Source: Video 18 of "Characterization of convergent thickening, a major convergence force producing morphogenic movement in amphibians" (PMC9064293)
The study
The authors use explants, live imaging and mechanical measurements to study convergent thickening, a movement in which the involuting marginal zone (IMZ), the ring of tissue around the vegetal endoderm, narrows around its circumference and thickens. They ask how it relates to other gastrulation movements and what drives it.

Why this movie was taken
To look at the behaviour of deep IMZ cells at the explant surface at two times around the start of gastrulation. Each panel shows an explant of deep upper dorsal IMZ, imaged on a compound microscope with low-angle illumination, which shows whole cells at the surface; no fluorescent marker or treatment is mentioned. Left panel: around Stage 9.5 (1.5 to 0.9 h before the onset of gastrulation, G0). Right panel: around Stage 10 (0.4 h before to 0.2 h after G0). The left-right axis of the tissue runs up and down. 1 min per frame; no clock is printed. Scale bar 200 µm.

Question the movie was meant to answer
How do the deep cells behave at each of the two stages, and does their behaviour differ between them?

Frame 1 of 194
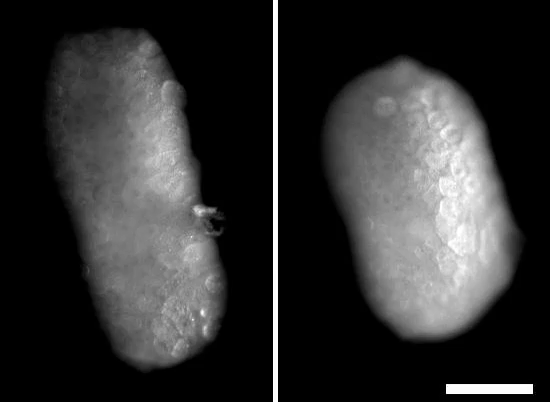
The deep cells of the upper dorsal IMZ, isolated here from the rest of the embryo, are yolk-filled mesenchymal cells that lie under the surface epithelium and become axial mesoderm. In the embryo they form part of a ring around the vegetal endoderm. In convergent thickening that ring shortens around its circumference while the tissue gains depth, which helps carry the IMZ toward and over the blastopore lip. One candidate cause is a rise in cell-cell adhesion and cortical tension, so the tissue behaves like a liquid reducing its exposed surface. Another is directed cell crawling or intercalation. An explant has no neighbours pulling on it, so any shortening along its left-right axis must come from its own cells.

At the start, both explants are still longest along that axis. The Stage 9.5 piece is long and slender, with rounded cells protruding loosely from one margin. The Stage 10 piece is shorter, broader and smoothly rounded, and large, blocky cells are packed along one side. Its compactness could reflect stronger cohesion near gastrulation onset, but also how it was cut or how long it has healed. A single frame cannot show motility; cell movements, shape changes and exchange of cells with the interior are what to follow.

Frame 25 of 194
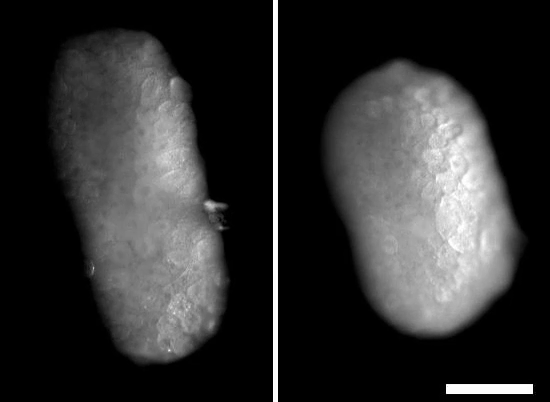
Deep cells at both stages are dividing while each tissue as a whole barely deforms. In the Stage 10 explant, the round cell lying apart from the blocky margin has two lobes by frame 10 and is two smaller cells by 15: cytokinesis, as expected of cells that after the mid-blastula transition still divide but no longer in synchrony (PMC3994770). Among the rounded cells along the neighbouring margin, at least one more splits by frames 15–20, so part of their growing number comes from division rather than from cells rising out of the interior. The larger cells further along stay closely packed.

In the Stage 9.5 explant, a cell on the flank opposite the bulging marginal cell elongates by frame 10, is two-lobed at 15 and is two ring-like cells by 20, and a larger pale cell beside it probably divides too. Rounded cells become better outlined next to the bulging cell, through rearrangement or focus.

Each image is held for about five frames, so this interval lasts about 5 min, not 24. Both explants shorten about 2% along the left-right axis. With divisions at both stages and no directed crawling or coordinated intercalation, nothing yet separates them.

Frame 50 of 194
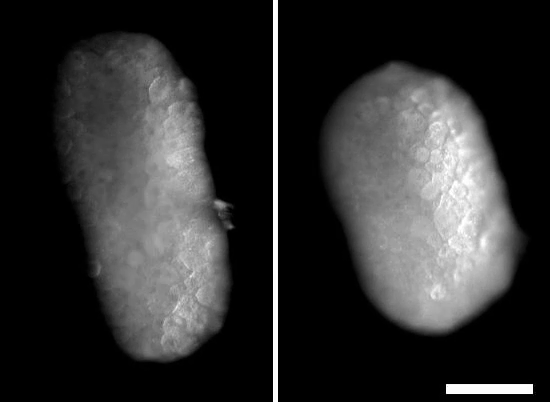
Deep cells keep dividing and changing their contacts locally, with little net tissue convergence. In the Stage 10 explant, a rounded cell among those near one end elongates by frame 40, roughly across the left-right axis, and is two spheres touching side by side by 45: cytokinesis again. Within the closely packed block, the largest, polygonal cell persists, while smaller convex cells become outlined along its marginal side from about frame 40 and narrow its exposed face. They could be separating from cells already there, dividing or emerging, since no furrow can be followed among them. A pale, ring-like cell on the open face loses its outline by frames 45–50, probably by flattening or sinking, although focus could contribute.

In the Stage 9.5 explant, the bulging marginal cell protrudes less while its neighbour becomes better outlined. A mid-face cell rounds into a compact, convex profile between frames 40 and 50, and angular boundaries sharpen at the opposite end. These changes suggest shifting cell contacts and cortical tension. Each explant shortens by only about 1–2%, and no sustained cell migration yet distinguishes the stages.

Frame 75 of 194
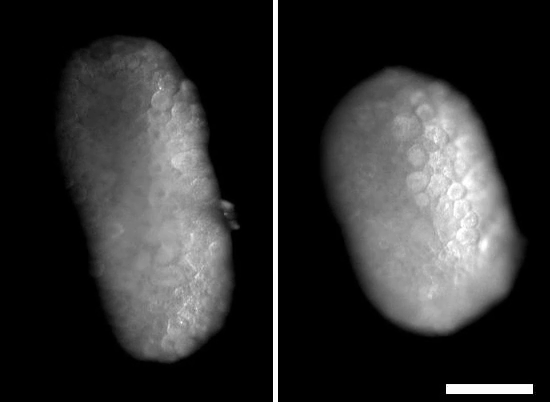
Deep cells at both stages round up and divide while their tissues stay cohesive. In the Stage 9.5 explant, a mid-face cell, still a single oval at frame 55, is dumbbell-shaped at 60 and two separate round cells by 65. This cytokinesis, complete within about 2 min, runs roughly along the left-right axis; both daughters dim by 75, probably flattening or sinking. On the margin, one cell rounds up as a granular neighbour comes into view beside it, by division or emergence, while the angular boundaries at the opposite end blur, so those contacts were probably transient, though focus may contribute.

In the Stage 10 explant, several cells beside the large polygonal cell become convex and well outlined after about frame 60, ending as a short chain over its narrowing exposed face. Rising cortical tension, mitotic rounding or emergence from below could each explain this. A neighbouring cell elongates at frame 55, narrows at a waist by 60–65 and ends as a smaller round cell beside a granular one, probably by division, though it may have been two overlapping cells. A bright cell near one end loses its outline.

Each explant shortens about 1–2%. Cells largely keep their neighbourhoods, with no directed migration evident.

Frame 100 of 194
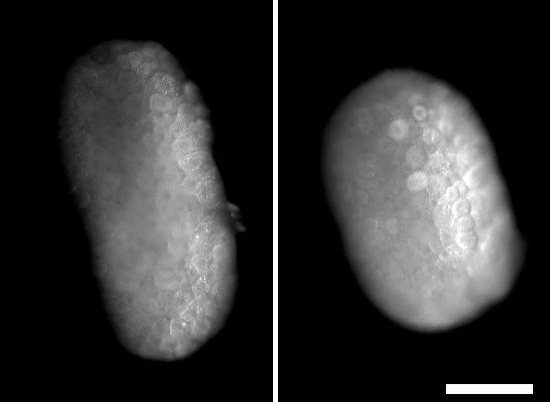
Deep cells in the Stage 10 explant are still changing shape and dividing, while their cohesive neighbourhood stays in place. At the end of the chain nearest the isolated round cells, a spherical cell is oval at frame 80, furrowed into two lobes at 85 and two smaller cells by 90, so cytokinesis takes about 2 min. The rest of the chain stays beside the persistent large cell. Nearby, a broad pale cell gives way to a smaller, sharper disc, and another round cell becomes slightly oval and more distinct; both fit mitotic rounding, though neither has a furrow. A smaller neighbour fades, probably by flattening or sinking, although focus could contribute.

In the Stage 9.5 explant, a brick-shaped cell away from the granular margin stands out throughout, its long axis lying across the left-right axis. A rounded marginal cell becomes more angular against its neighbours, suggesting broader contacts, and granular cells become better outlined nearby. Both explants shorten only about 2%, without evident directed migration.

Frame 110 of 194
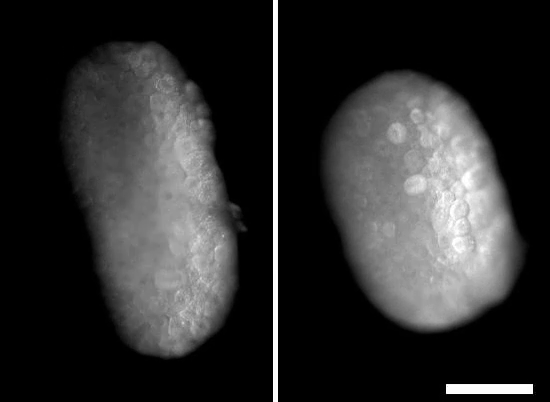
Deep cells change little over these 2 min, but one in the Stage 10 explant may be starting to divide. At the end of the chain farthest from the isolated cells, the end cell is replaced by a smaller bright disc with a narrow lobe beside it by frame 110, which could be division, blebbing or an uncovered neighbour. The isolated bright cell beside the chain stays slightly oval, about 50 by 42 µm, with no furrow. Its shape scarcely differs from that at frame 100, so it could be a rounded mitotic cell waiting to divide or a cell pressed by its neighbours. Along the chain, grooves between convex cells remain deep, which would fit locally high cortical tension relative to adhesion. The large elongated cell persists alongside.

In the Stage 9.5 explant, the brick-shaped cell keeps its elongated form, and small round cells become clearer near one end while a nearby angular cell loses definition. Both explants shorten only about 1%, and cells largely keep their neighbours, so no directed migration is evident.

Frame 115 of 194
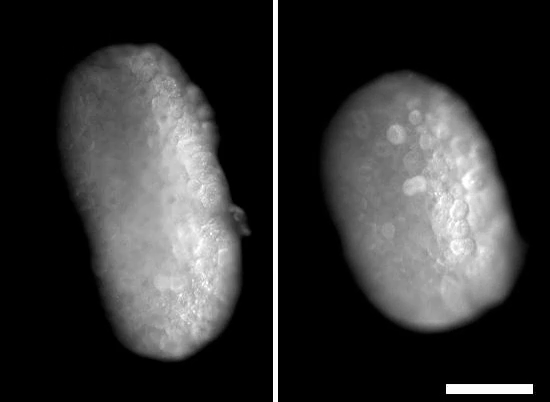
Deep cells are furrowing at both stages within the same minute. In the Stage 10 explant, the isolated oval cell beside the chain goes from slightly oval (about 1.2 times as long as wide) to 1.5 times with a waist between two lobes, so the steady oval was a cell about to divide. In the Stage 9.5 explant, the brick-shaped cell away from the granular margin becomes two-lobed, with a bright boundary across its middle, as expected when a furrow or new membrane separates daughters. An actomyosin ring probably drives both furrows.

Both cells divide roughly across the tissue's left-right axis, and the brick-shaped one was already elongated that way, so cell shape may have set its axis. An earlier Stage 9.5 cell divided along the left-right axis, so no shared orientation is evident. Neither explant measurably shortens meanwhile: division is a shared background behaviour that subdivides surface cells without itself explaining convergence.

In the Stage 10 chain, the end cell and its lobe are now two adjoining convex profiles, making division more likely than a transient bleb. Some granular Stage 9.5 cells look rounder, but image brightness stepped up here. Neighbourhoods persist, with no directed migration.

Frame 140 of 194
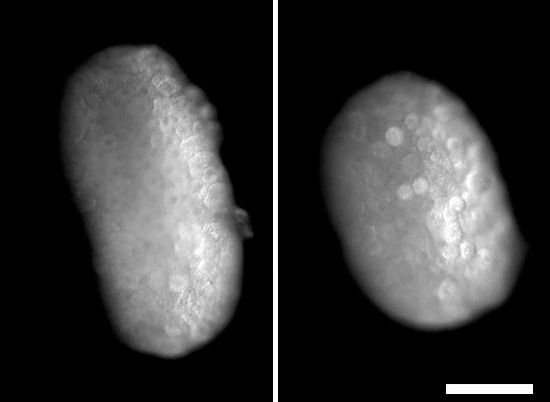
Deep cells complete cytokinesis at both stages, and their daughters round up, lose contact area and in some cases leave view. In the Stage 10 explant, the furrow of the isolated cell deepens by frame 120, and by 125 it has become two spheres that touch at little more than a point and stay that way. The pair at the end of the chain follows the same course, confirming division there. The large cell at the chain's other end divides too: it lengthens obliquely at frame 115, has a waist at 120 and a deep one at 125, and from 130 one daughter stands out as a sphere while its sister merges with the chain. Three neighbouring divisions within about 4 min make this patch the busiest so far. Such rounding fits cortical tension outweighing adhesion around mitosis. From about frame 132, boundaries between the chain's middle cells soften beside the large elongated cell; contacts may be broadening, though focus could contribute.

In the Stage 9.5 explant, one daughter of the two-lobed cell becomes a clear round cell by frame 130, while its sister dims, probably by flattening or sinking.

Both explants shorten about 1%. Daughters stay near where they formed, so no directed migration distinguishes the stages.

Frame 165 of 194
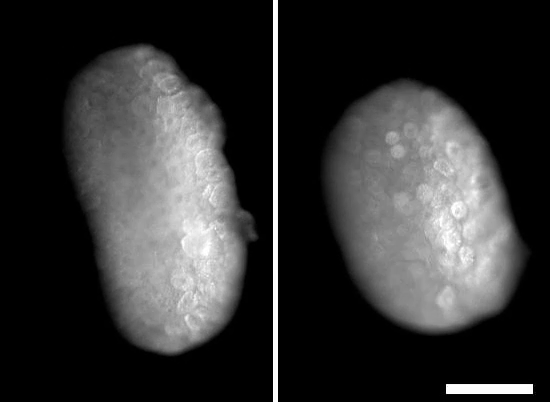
Deep cells keep dividing, and daughters from the previous round are losing their mitotic roundness. In the Stage 10 explant, the large spherical cell near one end stays round through frame 148, becomes oval by 153, constricts into two lobes by 157 and is two smaller spheres by 161. The speed and the waist mark this as cytokinesis, presumably actomyosin-driven. This cell divides roughly along the left-right axis, unlike the two noted at frame 115, which weakens any idea of a shared division orientation.

The earlier daughter pair separates. One daughter broadens and fades, probably flattening or sinking as adhesion recovers, while its sister becomes granular beside the chain, so their near-spherical state was temporary. The cell at that end of the chain stands out as a rounder disc.

In the Stage 9.5 explant, a large bright cell bulges out mid-margin by frame 165, and angular cells sharpen near one end, through emergence, rounding or focus. Both explants shorten only about 1%, with no directed migration evident.

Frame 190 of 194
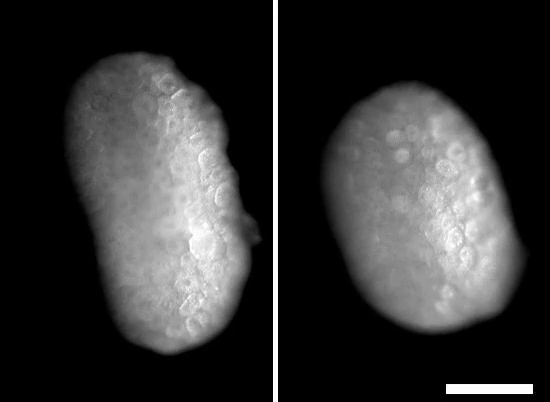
Deep cells in the Stage 10 explant go through another division while the last daughters relax into the tissue. The isolated bright cell at the end opposite those daughters develops two lobes by frame 177 and is two smaller cells by 190, probably after cytokinesis. The previous sphere pair moves slightly apart; one daughter broadens and dims while the other stays compact. Such asymmetric recovery, also seen in the earlier pair, suggests that cells re-spread or sink as mitotic tension falls and adhesion recovers. The sharp disc beside the chain fades by about frame 182, probably by flattening or sinking, though focus could contribute, while its chain neighbours persist.

In the Stage 9.5 explant, the bulging cell on the granular margin persists and becomes more polygonal, suggesting that its contacts have broadened. A crisp, straight edge develops next to the ring-like cell.

The Stage 9.5 piece shortens about 2–3%, the Stage 10 piece about 1%. With cells keeping their neighbourhoods, local reshaping rather than directed migration probably accounts for this, though tilt could too.

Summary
The deep upper dorsal IMZ behaves as a cohesive mass of mesenchymal cells that reshapes without visible external pulling. The 1–3% shortenings add up: from frame 1 to 190 the outline shortens about 11% in each explant (from about 785 to 700 µm at Stage 9.5, 655 to 580 µm at Stage 10), while broadening by roughly 7% and 4%. The movie holds 39 distinct images, each repeated about five times, so it spans about 38 min per panel. The visible area falls about 7% in both, as it would if tissue moved into depth, but depth is not seen and tilt could contribute.

Cells on the exposed face draw together along the left-right axis by only about 1% (Stage 9.5) and 3% (Stage 10), much less than the outline. Most shortening therefore occurs toward the ends, which probably round in, rather than by cells converging across the face. Meanwhile cells bulge, round up, become angular against neighbours, divide, and fade by flattening or sinking. Once elongation starts, cytokinesis takes about 2 min (Stage 10, frames 80–90 and 150–160; Stage 9.5, frames 55–65).

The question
Partly answered. At both stages, deep cells change shape and contacts, divide, and appear or disappear at the surface, without evident directed migration or coordinated intercalation. Both explants shorten similarly, so convergence-like shape change is already under way about an hour before gastrulation. Stage 10 cells more often stand out as separate spheres, and about nine divisions can be recognised there (for example frames 1–15, 40–45, 80–90, 110–130, 150–160, 175–190) against three or four at Stage 9.5 (frames 10–20, 55–65, 110–120), where cells mostly look granular or angular. With one explant each and poorer contrast at Stage 9.5, this difference is not established. Sinking and emergence cannot be told from focus changes or flattening, interior cells are unseen, and no forces are measured.

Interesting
1. Sister cells often recover differently after division. In three Stage 10 pairs and one Stage 9.5 pair, one daughter broadens, merges or fades while the other stays distinct (frames 125–190). Adhesion, tension or depth may differ between sisters. Confidence is low to moderate; membrane-labelled confocal stacks with lineage tracking would test it.

2. Both outlines shorten by the same fraction despite different shapes and stages, mostly at their ends. Surface-tension-driven rounding would do this and, as proposed for convergent thickening, needs cell motility but no polarised behaviour (PMC5896886). Wound healing is a rival, since cut ectoderm and mesoderm explants both round up within about 45 min (PMC7815211). In a companion movie of this study, a dorsal marginal-zone explant narrowed by nearly a fifth and rose by about 30% while an animal-cap explant beside it barely rose, which favours a tissue-specific cause. Confidence is moderate for the shortening, low for the cause. Side views of equally cut, equally healed explants, with myosin or cadherin reduced, would help.

3. Divisions are staggered and their axes vary (across the left-right axis at frames 45 and 115, along it at 60 and 157). Division may loosen contacts and help tissue flow without setting its direction; this function is a guess. Late Xenopus gastrulation can proceed without division, but embryos blocked from late blastula arrest (PMC13144160), so the period filmed here is worth testing: block mitosis and measure shortening, and map spindle angles in many explants.

